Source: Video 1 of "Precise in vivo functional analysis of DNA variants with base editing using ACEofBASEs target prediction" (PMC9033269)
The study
The authors present a web tool for designing guide RNAs for base editors, which change single DNA bases, and test cytosine and adenine editors in living medaka and zebrafish embryos by looking at eye pigment, GFP and the heart.

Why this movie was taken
It belongs to the test of a cytosine editor on a known heart gene. One-cell medaka (Oryzias latipes) embryos were injected with evoBE4max mRNA and a guide RNA to put a premature stop codon into tnnt2a, which encodes cardiac troponin T (probably at Q114; the caption does not name the site). Control injections had guide RNA only. Two whole embryos are shown side by side in transmitted/reflected light colour, without fluorescent markers, apparently on a stereomicroscope. The authors' printed labels are "normal" (left) and "silent" (right), their phenotype classes; whether the left embryo is an injected control is not stated, nor is the exact age. The printed clock runs from 00:00 to 09:54 seconds (about 10 s). Scale bars 400 µm.

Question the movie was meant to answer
How do the heart and the overall appearance of the embryo compare between the two panels?

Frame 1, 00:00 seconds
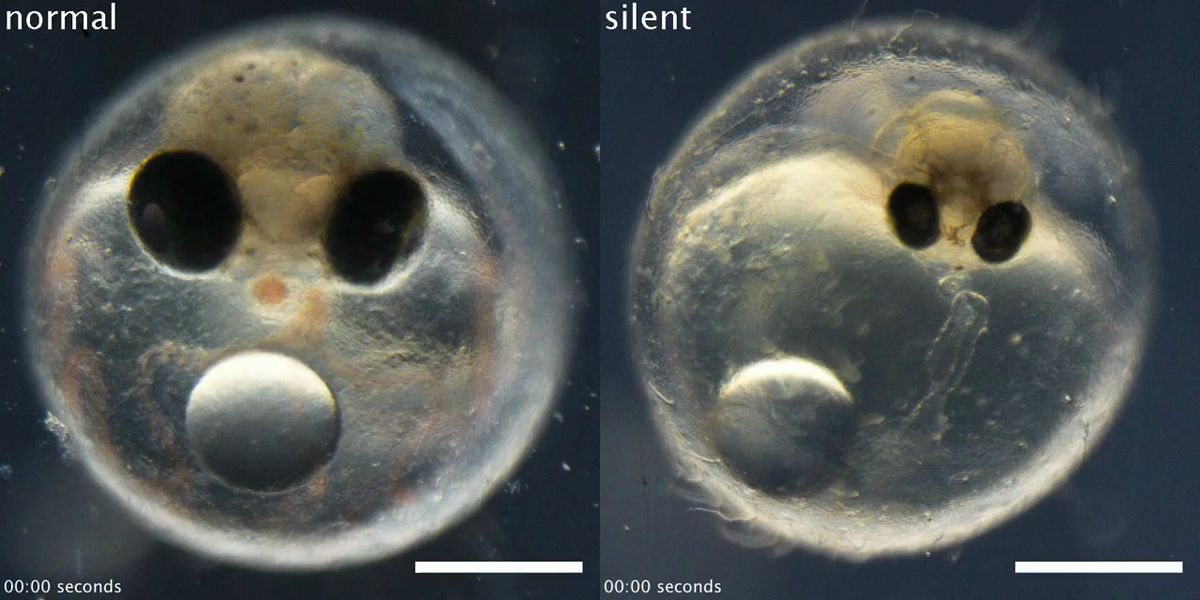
These are two medaka embryos still in their chorions, each lying on a yolk that holds a single oil droplet. The fish heart takes in venous blood from veins crossing the yolk and pumps it through atrium and ventricle toward the gills and body. Its beat depends on cardiac troponin T, which anchors the troponin complex to tropomyosin so that calcium can switch actin–myosin contraction on and off. In zebrafish, loss of tnnt2a disrupts sarcomeres and leaves the heart silent. The base editor aims to mimic this by writing in a premature stop codon, and small embryos can survive for a while without circulation because oxygen diffuses in.

The normal embryo is carrying blood: haemoglobin-coloured cells fill a compact heart region just below the eyes and the broad veins over the yolk. In the silent embryo, a thin, pale, stretched tube, probably the unlooped heart, runs from beneath the head across the yolk, and neither it nor the yolk surface shows obvious blood. Its head is smaller and its eyes are about half as wide at the same scale, so growth is reduced or delayed, perhaps from lost circulation, editing toxicity or another cause. A single frame cannot show whether either heart beats.

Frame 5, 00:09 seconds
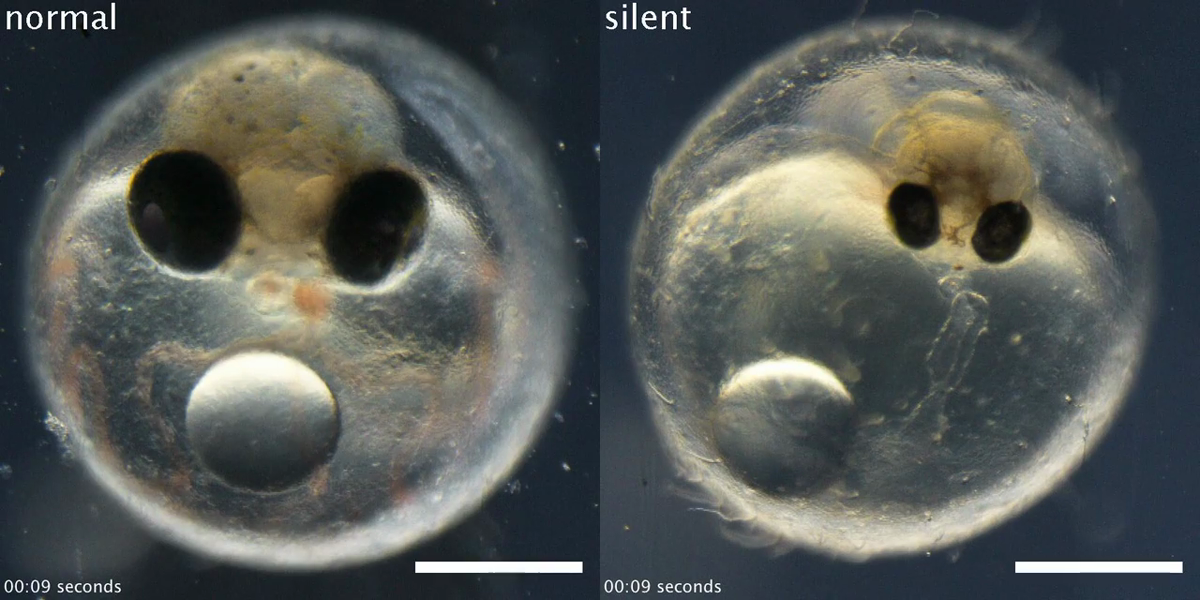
The normal heart is pumping, with its two chambers caught in opposite phases of one beat. The clock counts seconds and sixtieths, so this interval lasts only 0.15 s. At the start the chamber on the embryo's right, probably the ventricle, is already part-way through ejection, holding a shrinking pool of red cells within a pale wall. By 00:04 only a small core is left there, while its neighbour, probably the atrium, and the inflow from the yolk are full. At 00:09 the ventricle is nearly empty, the atrium is a dense, rounded pool and the inflow has paled, as expected if the inflow tract has just emptied into the atrium.

The silent heart keeps nearly the same narrow outline across these moments, with no blood entering it. This fits weak or failed contraction after troponin T loss, but 0.15 s is far too short to say that it never moves. In zebrafish lacking tnnt2a, calcium waves can still cross the arrested heart (PMC6918781), so a defect here could lie in the sarcomere rather than the pacemaker.

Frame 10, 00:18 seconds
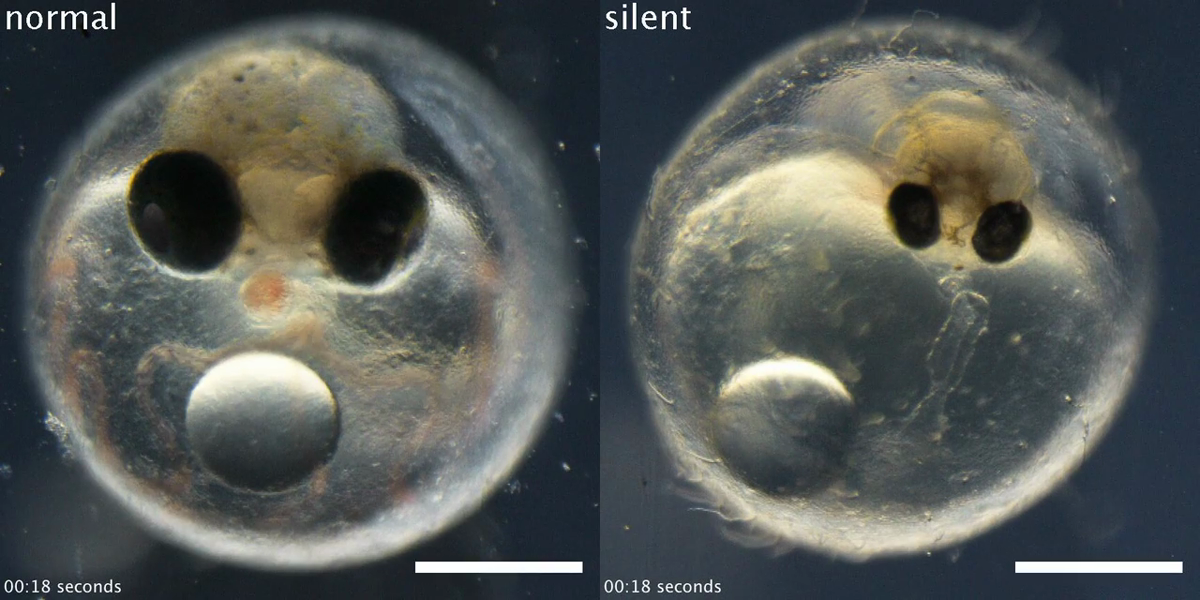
The normal atrium contracts and passes its blood to the ventricle. At 00:09 the atrium held the dense pool of red cells; by 00:14 it has paled and the ventricle has coloured, and by 00:18 the ventricle is round and full, the atrium nearly clear, and blood is gathering at the inflow again. This order supports the chamber identities proposed earlier. Excitation probably reaches the ventricle after a short delay at the atrioventricular canal, so the ventricle is still relaxed while it fills. The whole transfer takes about 0.15 s. The ventricle was already ejecting when recording began, so no complete ventricular cycle has yet been seen and the rate is still open.

The silent tube is not quite still. At 00:14 to 00:18 the walls of its inflow half shift by about 2 µm, slightly inward, while the surrounding yolk stays put. No blood moves with it. This looks like a feeble twitch, far weaker than the normal beat, but a single event could still have another cause.

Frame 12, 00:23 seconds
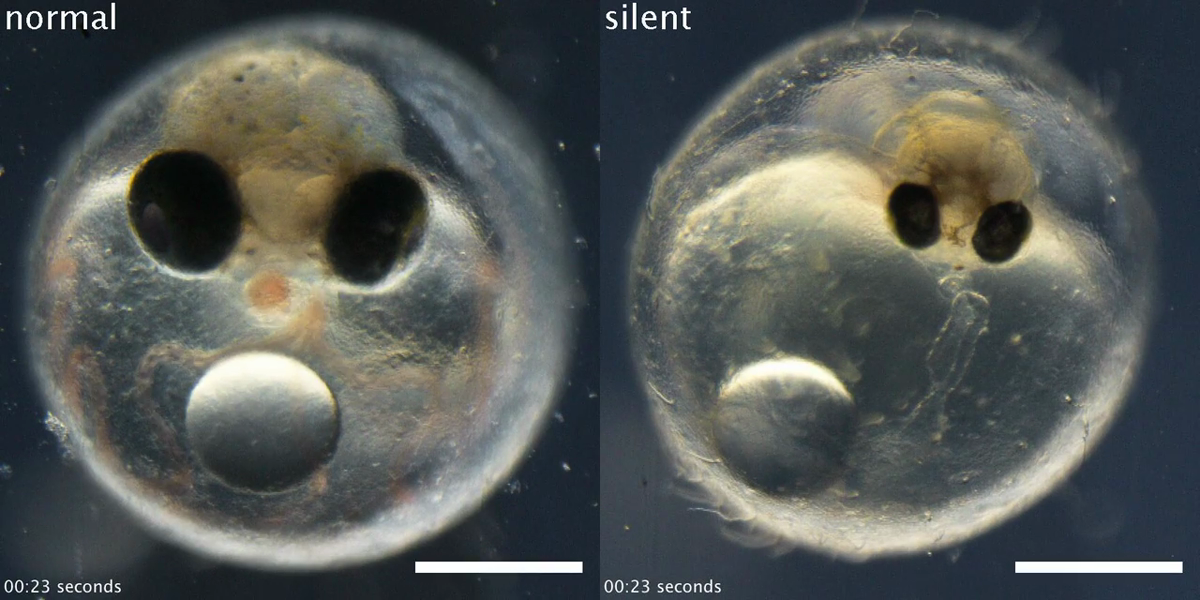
The normal ventricle still holds its blood while the next load arrives behind it. The round pool of red cells in the ventricle has shifted slightly but has hardly shrunk. Meanwhile the stream of blood from the yolk has thickened and reaches further up toward the atrium. The atrium has therefore probably relaxed and is starting to refill while the ventricle is at the end of filling or just beginning to contract. Valves or the narrow atrioventricular canal should limit backflow in this phase, but they cannot be resolved here.

The silent tube's walls have returned to their starting position by 00:23, so the small shift was brief and reversible, as expected for a twitch that relaxes. The tube carries no visible blood before, during or after it, so this movement produces no visible flow.

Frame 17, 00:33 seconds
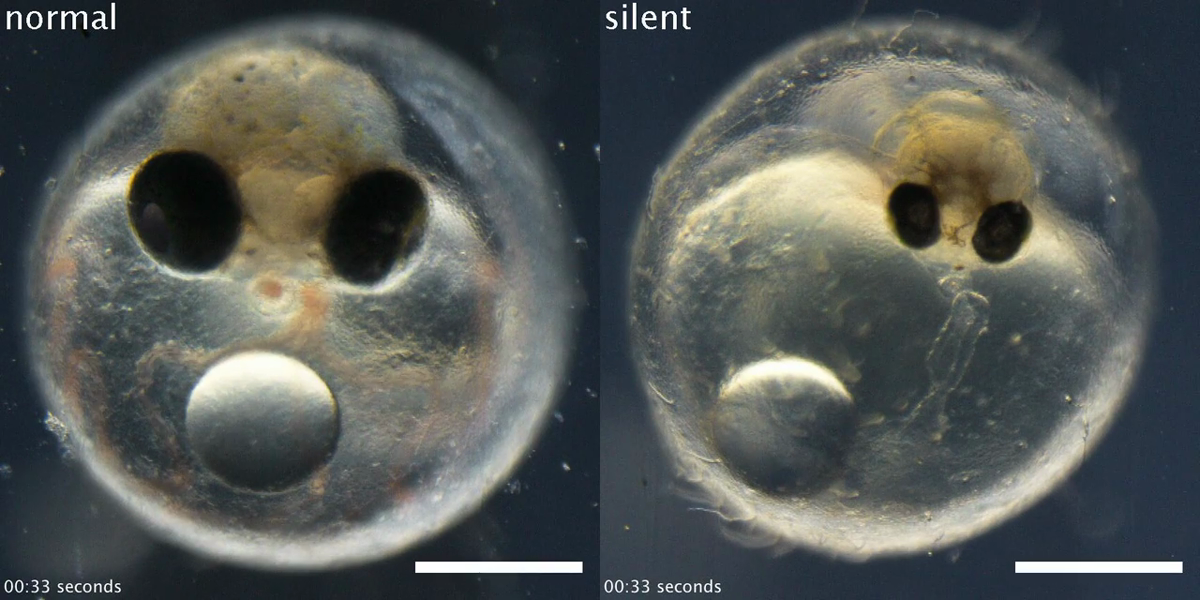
The normal ventricle is now in systole and ejecting blood. Its pool of red cells shrinks and rounds up by 00:28, and by 00:33 only a small core is left on the side toward the head, with pale wall around it; the visible pool has lost about two thirds of its area. Troponin-regulated actin–myosin shortening is probably squeezing the lumen shut and driving blood toward the outflow tract, though the outflow vessel is not resolved. Over the same 0.17 s, blood climbs from the yolk inflow and thickens into a dense column beside the ventricle, so the atrium is filling while the ventricle empties. This alternation is what keeps flow one-way.

The ventricle was last seen in this phase of emptying at about 00:00–00:04, so one cycle probably takes roughly half a second, in the region of 110 to 130 beats per minute, resting on a single beat.

The silent tube stays at rest and bloodless through this normal ejection. The earlier twitch has not yet recurred, so whether it is rhythmic remains open.

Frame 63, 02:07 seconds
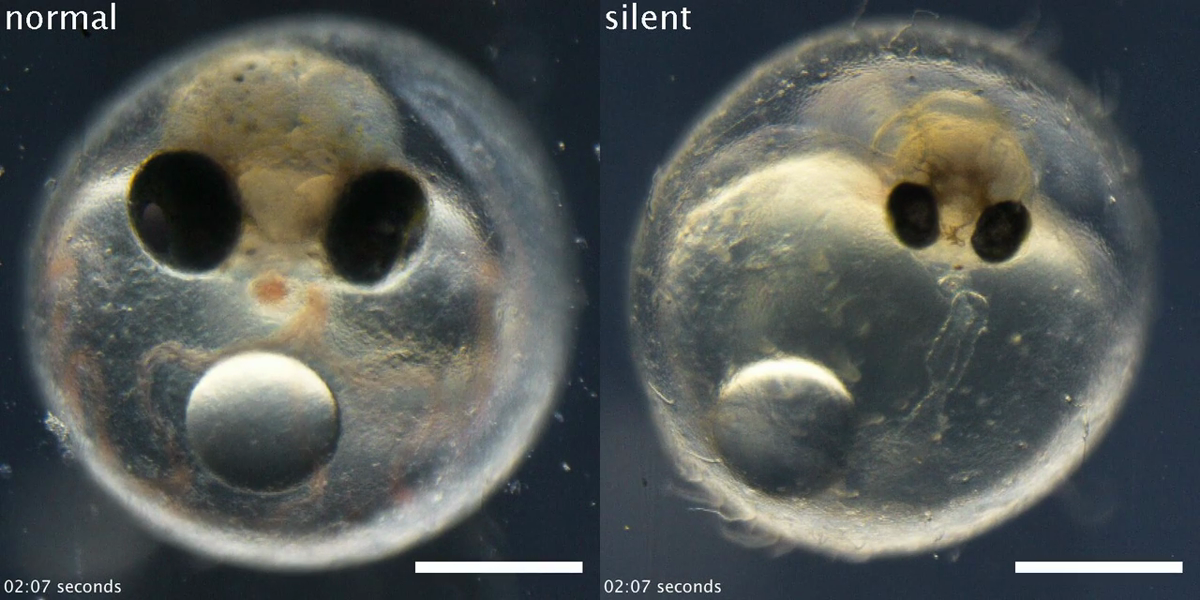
The normal heart is beating steadily: the ventricle refills at 00:47, 01:20 and 01:53, so three more beats have passed. In the latest beat, the ventricle empties to a faint core while the atrium fills to a dense pool by 01:48. The atrium then clears within about 0.15 s as the ventricle fills, and by 02:07 the ventricle is shrinking again as the inflow column rises. Atrial filling takes longer than emptying, as expected if venous return loads a relaxed chamber that then contracts as one electrically coupled unit. Matching phases at 01:34 and 02:07 give 0.55 s per beat, near 110 per minute, close to the 116–118 measured in stage-34 medaka at 26 °C (PMC3936829).

The silent heart is also twitching rhythmically, though without effect. Its walls jerk at about 00:47, 01:15 and 01:48, near 0.5 s apart, then relax each time. The excursion is about 2 µm, strongest in the inflow half, and both arms of the inflow and the nearby yolk stay still. Regular recurrence suggests a pacemaker that still fires and muscle that barely shortens, as expected if troponin T is nearly but perhaps not completely lost. No blood enters the tube.

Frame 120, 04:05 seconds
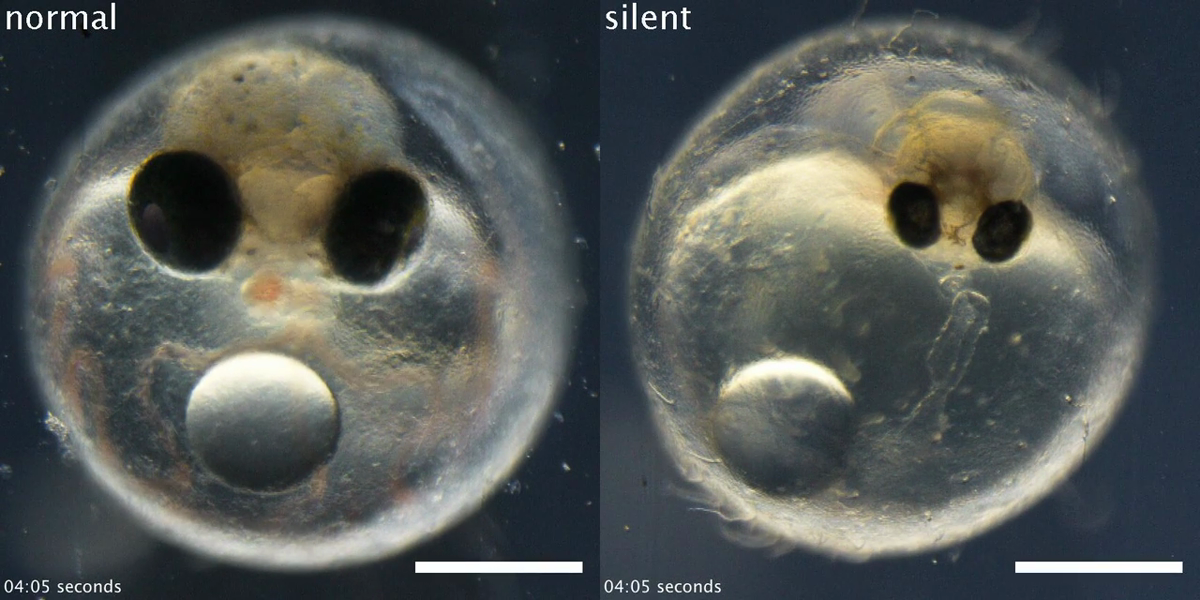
The normal heart keeps a stable two-chamber rhythm, with ventricular fillings at 02:26, 02:59, 03:32 and 04:05. In the latest complete beat the ventricle stays full until about 03:41, while blood re-enters from the yolk. It then empties to a faint core by 03:56 as the atrium loads, and between 04:00 and 04:05 the atrium clears much of its load into the refilling ventricle. Atrial emptying is the faster step, and ventricular ejection the slower one. This probably reflects rapid activation of the small atrium, then a delay before the ventricle contracts. A beat again takes about 0.55 s, near 110 per minute.

The silent tube stays bloodless but twitches four times, at about 02:17, 02:50, 03:18 and 03:46. Each twitch lasts only about 0.1–0.2 s and leaves the tube at rest for most of the cycle. Its timing drifts against the normal heart's, as expected for two hearts with independent pacemakers. Excitation therefore probably persists while force generation has nearly failed, although electrical activity is not visible here.

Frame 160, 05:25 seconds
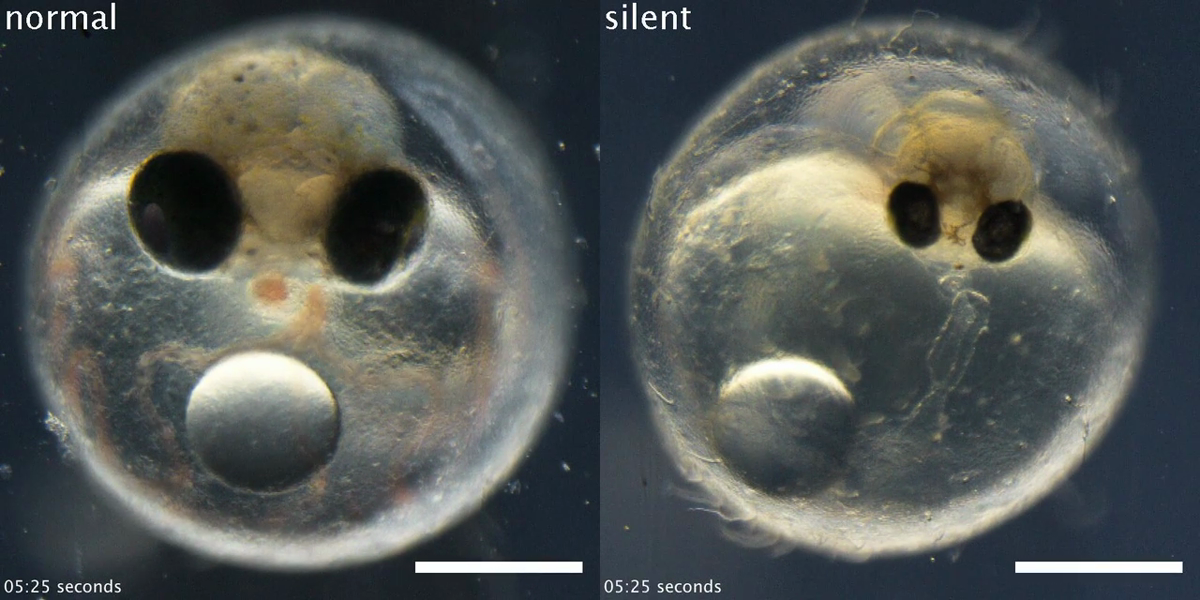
The normal heart is driving blood forward as a sequential wave, with little visible change in rhythm or filling. From 04:52 the ventricle ejects, shrinking to a faint core by 05:06, while the inflow column shortens and its lower part clears into a dense, compact atrium. The atrium then pales and the ventricle refills by 05:16; by 05:25 the ventricle is shrinking again beside a new inflow column. This supports the earlier idea that the inflow tract empties before the atrium does, probably because excitation starts in sinus venosus pacemaker cells and spreads downstream. Matching phases at 04:52 and 05:25 again give 0.55 s per beat, near 110 per minute.

The silent tube twitches at about 04:19, 04:48 and 05:21. At 04:48 the inner wall of its inflow half visibly jumps sideways and the outer walls draw slightly inward, then all return. The tube has therefore formed with an open lumen and still moves, but its shortening is too small to displace blood. Its missing blood may be pooled out of view; that needn't mean blood cells failed to form.

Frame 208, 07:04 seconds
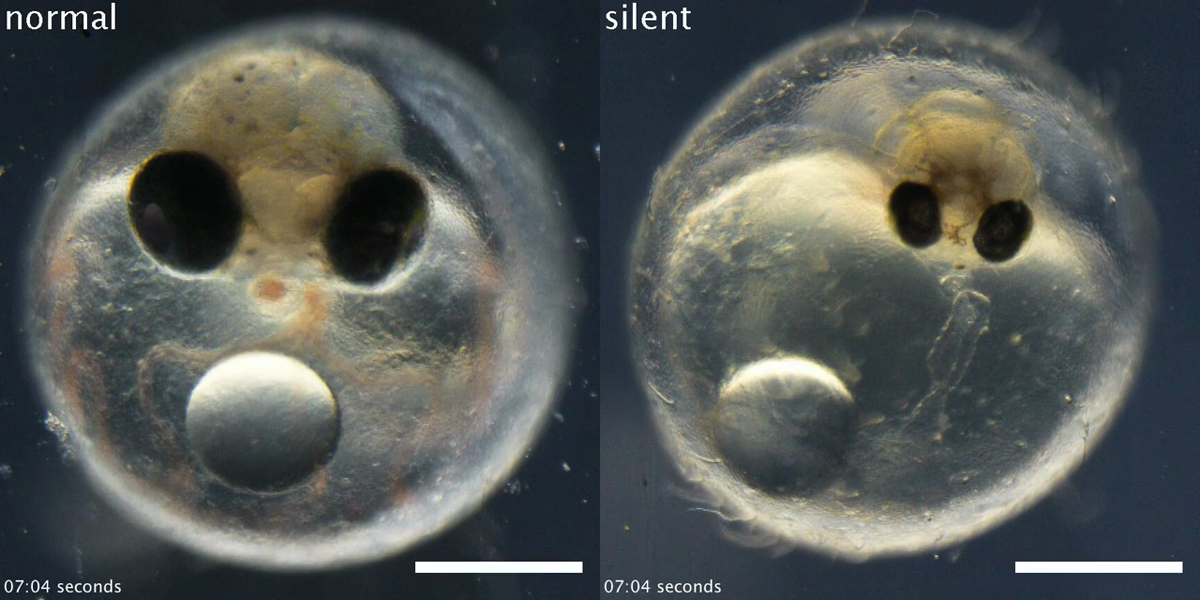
The normal heart is sustaining steady output. The 1.65 s since 05:25 fits three beats of 0.55 s, and the heart returns to nearly the same phase: a shrinking ventricular pool beside a rising inflow column. In the latest beat, the atrium delivers its dense load abruptly between about 06:45 and 06:50; the ventricle holds it for roughly 0.1 s, then the pool shrinks gradually through 07:04. A pale rim persists around the shrinking blood core, probably thickening muscle and cardiac jelly pressed inward. The yolk veins stay filled, providing a steady supply for each atrial refill.

The silent heart remains narrow and bloodless, yet twitches at about 05:49, 06:22 and 06:50, still near twice a second. In zebrafish, contraction and flow help shape the chambers, but early looping proceeds even when tnnt2a knockdown suppresses the beat (PMC8354640). Weak contraction alone is therefore a doubtful explanation for this heart's simple tubular form; developmental delay, stretching by fluid around the heart or other effects of injection remain alternatives.

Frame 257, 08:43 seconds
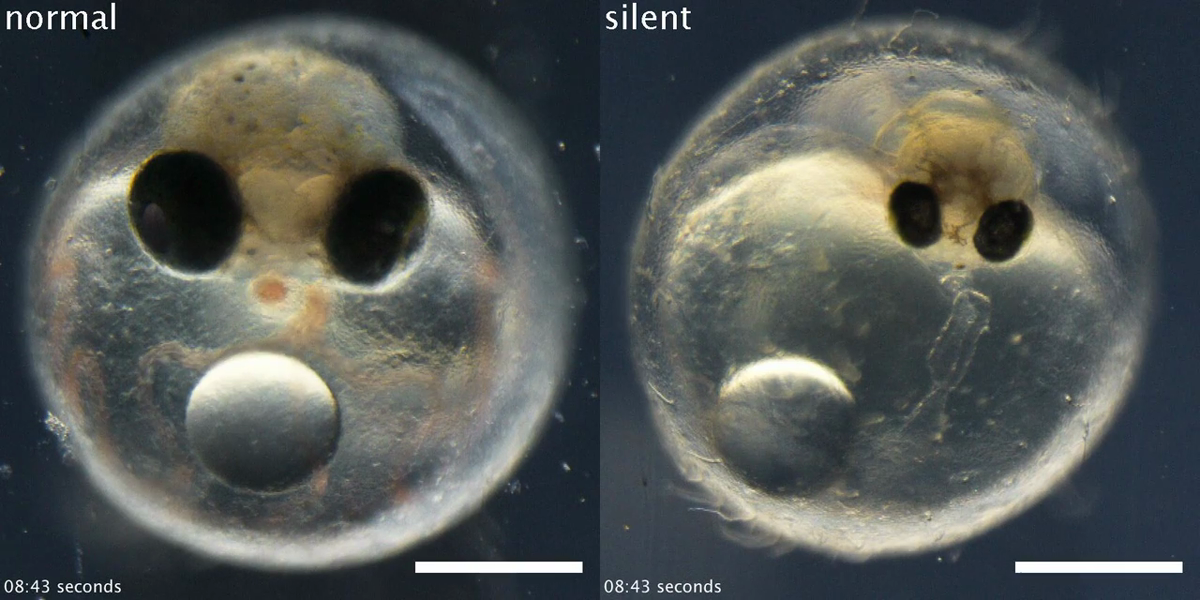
The normal heart keeps a nearly constant rate and stroke, so the two-chamber pump is close to steady state. It completes three beats between 07:04 and 08:43 and returns to a similar ejection phase; the filling at 08:01 comes slightly late, about 0.6 s after the one at 07:23, within the small beat-to-beat variation expected of a living pacemaker. In the beat that starts at 08:01, the ventricle takes about 0.3 s to go from full to a faint core, whereas much of the next atrial load crosses within about 0.1 s, between 08:29 and 08:34. At 08:29 the atrial blood spreads toward the ventricle and begins to colour it while the inflow below stays pale, so early transfer is mainly forward. The inflow colours again by 08:34, probably from new venous return, though some atrial backflow cannot be excluded. The faint core suggests that a little blood remains after ejection.

The silent tube stays bloodless but twitches at about 07:23, 07:51 and 08:20, the first more weakly than most. Its rhythm is not slow, so the defect is in force rather than rate. Persistent rhythm favours a sarcomere defect over failed pacemaking.

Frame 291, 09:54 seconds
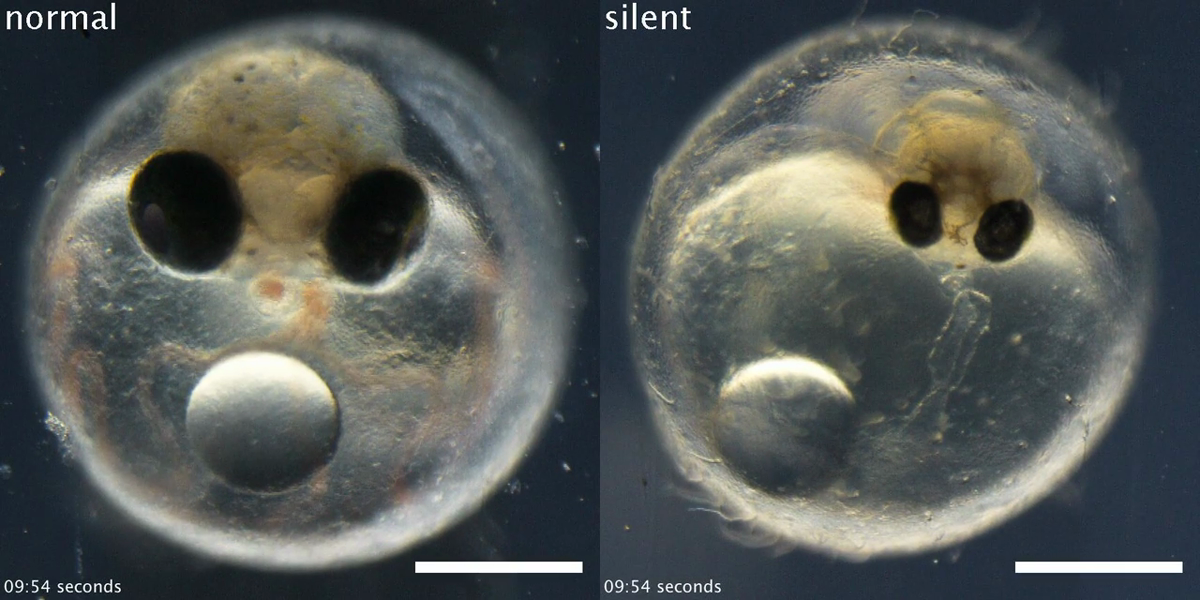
The normal heart completes about two more beats and ends in mid-ejection, so its rhythm holds to the close of the recording. The atrium packs its blood into a dense pool by 09:31 and passes most of it to the ventricle by 09:40. At 09:54, about 0.23 s after filling, the ventricle still holds a sizeable core while new blood climbs the inflow, in keeping with an ejection lasting about 0.3 s. Over the whole recording it fills 18 times, 0.55 s apart on average, near 109 per minute.

The silent heart stays a narrow, bloodless tube, with further twitches at about 08:53, 09:26 and 09:49. In all it twitches about 20 times, roughly 0.5 s apart, near 119 per minute, so it beats at a normal rate with almost no stroke. This fits contractile force nearly lost after troponin T disruption. A little may remain because editing in an injected embryo is often mosaic; partial tnnt2a knockdown in zebrafish weakens contraction without abolishing it (PMC3825550). Only sequencing could confirm the edit. The smaller eyes and head may have another cause: zebrafish can survive for several days without circulation (PMC7554775), so delayed development or injection toxicity remains plausible.

